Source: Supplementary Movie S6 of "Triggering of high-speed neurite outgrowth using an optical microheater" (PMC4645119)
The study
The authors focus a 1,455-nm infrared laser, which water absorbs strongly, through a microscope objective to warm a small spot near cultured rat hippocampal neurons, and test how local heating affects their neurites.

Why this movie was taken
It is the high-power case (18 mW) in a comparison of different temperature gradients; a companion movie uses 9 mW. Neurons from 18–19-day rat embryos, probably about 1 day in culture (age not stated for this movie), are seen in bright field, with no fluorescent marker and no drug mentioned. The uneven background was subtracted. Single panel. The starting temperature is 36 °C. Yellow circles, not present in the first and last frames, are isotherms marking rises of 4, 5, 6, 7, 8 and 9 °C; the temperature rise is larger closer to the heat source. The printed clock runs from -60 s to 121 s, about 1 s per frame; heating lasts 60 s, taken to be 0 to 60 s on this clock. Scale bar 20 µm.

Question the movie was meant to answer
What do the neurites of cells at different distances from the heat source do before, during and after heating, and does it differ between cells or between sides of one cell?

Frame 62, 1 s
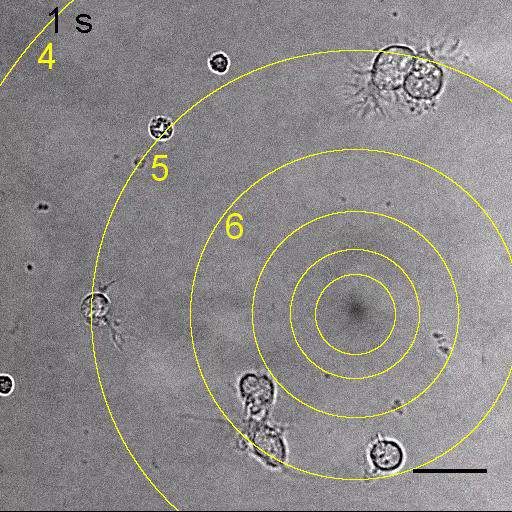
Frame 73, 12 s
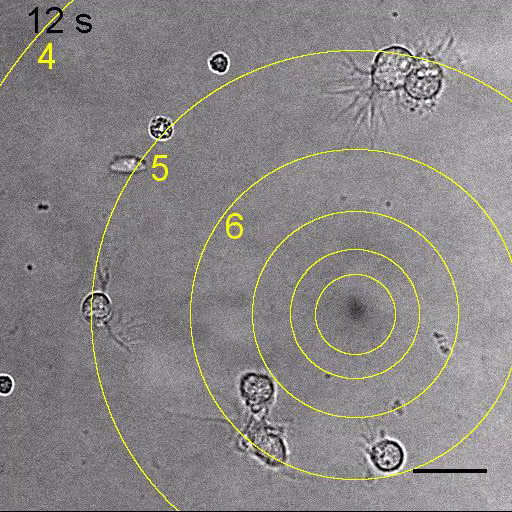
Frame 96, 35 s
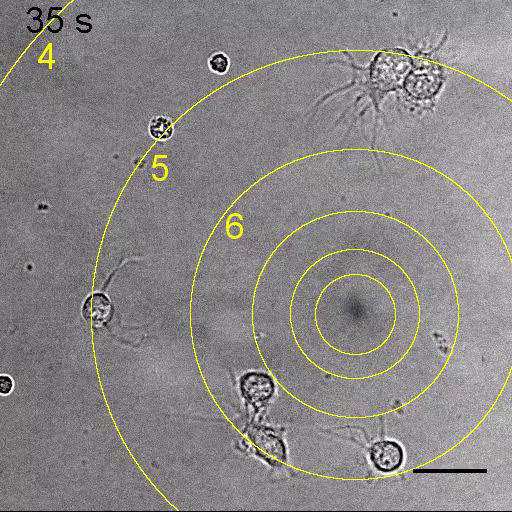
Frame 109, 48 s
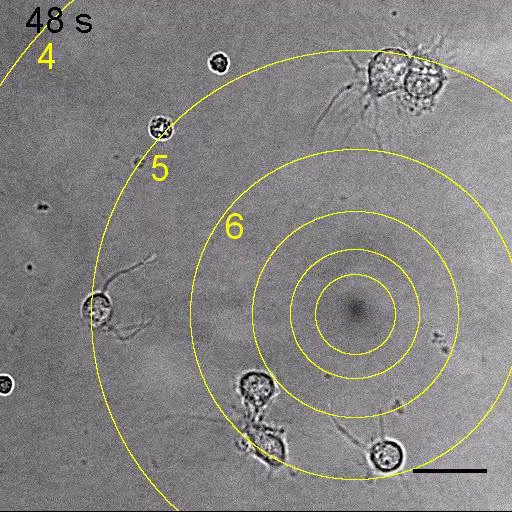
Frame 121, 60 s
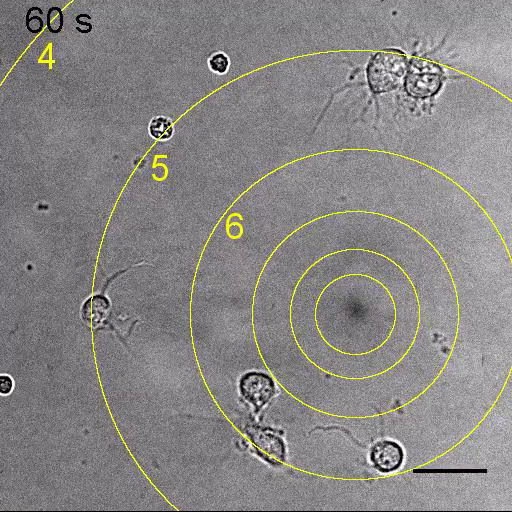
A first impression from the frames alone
A modest temperature step switches several neurons within seconds from balanced exploration to sustained outgrowth. Seen: before heating, tips move a few micrometres out and back. Within about 6-12 s of heating, three of the four cell groups lengthen processes, and by 35-58 s several reach roughly 12-25 µm. The necked pair adds less. Known: motors, microtubule assembly and actin turnover speed up with temperature. Inference: an ordinary rate increase from about +5 to +6 °C seems too small to turn zero net growth into about 0.5-0.7 µm/s of net growth. Warming may tip a near-balanced contest between extension and contraction, so a small change in rates gives a large change in net growth.

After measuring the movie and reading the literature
Brief warming makes neurons shoot out processes
In this movie, warming by about 5-6 °C made 3 of 6 young nerve cells extend thin processes roughly 8-14 µm further within a minute, which is the main published result of the source paper.

When the laser comes on, 3 of the 6 living cell bodies in this dish lengthen their processes, mostly from within about 10 s. The left soma of the pair had a reach of 15.1-17.0 µm before heating and about 24-26 µm by 25-30 s; the lone cell's upper process went from 9 to 21 µm and the rounded cell from 7 to 21 µm. The necked cells and the pair's right soma did not clearly gain. Two dead cells and an empty area scored near zero throughout and debris hardly moved, so focus, overlay and laser light do not explain it.

Two details go against the first reader. Net speed is about 0.2-0.35 µm/s, with about 0.5 in a short burst. The pair cell stops advancing halfway through heating.

Heat-locked growth appears in 5 of 5 other movies opened, two of them by eye only. Flow without heat does not produce it, and a membrane dye shows new processes rather than old ones unfolding.

The explanation, a near-balanced contest tipped by warming, is partly supported, and nothing in this movie tests its cause. The needed test, speeds of single tips, could not be made. The substitute, membrane area gained against lost, gave a mixed answer. In one dyed cell gain about doubled while loss barely changed during the first six seconds, outside its pre-heating range, and the excess was gone by about 12-18 s. In the other, the early ratio was mostly no larger than its own unheated fluctuations, and later gain and loss both rose about threefold, which suits a plain speed-up of both. Sideways sweeping contributes to these counts.

From the paper's numbers, elongation rises about 3.3-fold for a step that raises microtubule-tip speed 1.5-fold, so net growth is amplified over one underlying rate. But growth slows at constant heat, and a step from 25 to 36 °C gave more growth than steady 36 °C, in four cells. A brief imbalance fits these better than a lasting switch. Reduced growth under myosin inhibitors argues against simple loss of contraction.

The finding is the paper's title result and its Fig. 2a. The authors also suggest an unbalanced tubulin equilibrium, plot area gain and loss after 60 s and model the reshaping of the growth cone. What is left is the order of gain and loss in the first seconds, seen in 1 of 2 cells: a lead, not a finding.

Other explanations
1. General speed-up of both extension and retraction, giving larger excursions (about 25%). For: S1 gain and loss both about threefold. Against: reach rises and stays up during heating, S10 gain rises about 2-fold but loss about 1.2-fold at first, and growth slows under constant heat.

2. Convection dragging or straightening loose processes (about 5% as main cause). For: free cells are swept inward at 12-27 s and long processes bend. Against: stronger flow gave 2.7 µm, heat 10.7 µm in the same 8 cells. It probably adds to radial reach.

3. Refocus or unfolding (about 1%). Against: two dead cells unchanged; membrane dye shows short, then long processes.

4. Calcium or TRP signal as trigger (about 5%). For: calcium rises; EGTA and BAPTA-AM lower growth. Against: EGTA-AM has no effect and ruthenium red enhances the calcium rise while only partly lowering growth.

Contributing, not exclusive (about 30%): fan-like edges reshaped into thin processes. Fans thin out in S1 and S10; in S1 area rises about 10% while reach rises 38% by 60 s, but dim processes are under-counted. The paper's model (Fig. 5d) already draws this.

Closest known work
PMC4645119 (source, opened): same movie, same effect, endpoint area gain and loss, and a related imbalance idea. Left over: only the second-by-second order of gain and loss, which I found in 1 of 2 cells.
PMC8921355 (group's review, opened, neurite passages): restates the result; attributes it to heat-accelerated polymerization and motor sliding.
PMC6275320 (opened, force-balance passages): neurite growth or retraction set by opposing forces, and a close balance suggested for back-and-forth growth cone motion; no heating in the passages read.
PMC11082174 (opened, passages): heating promotes PC12 neurites over hours rather than seconds.
PMC4962095 (abstract only, not opened): near-infrared heat field repels axons; opposite direction.

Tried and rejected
- My first reading of S1 as a clear gain-over-loss asymmetry: withdrawn. With 10 s windows, three thresholds and three lags, its ratio mostly lies inside or at the edge of the pre-heating spread.
- Ring texture energy and drift in a check: wrong coordinates, discarded.
- First envelope threshold: blank area contained debris; only its drift figures kept.
- S8 pixel count: heated panel did not exceed flow although growth is plain by eye; the measure failed there and is not used.
- S7 near-cell envelope and several S7 boxes: contaminated by floating cells or static texture.
- Individual tip tracking: not done.

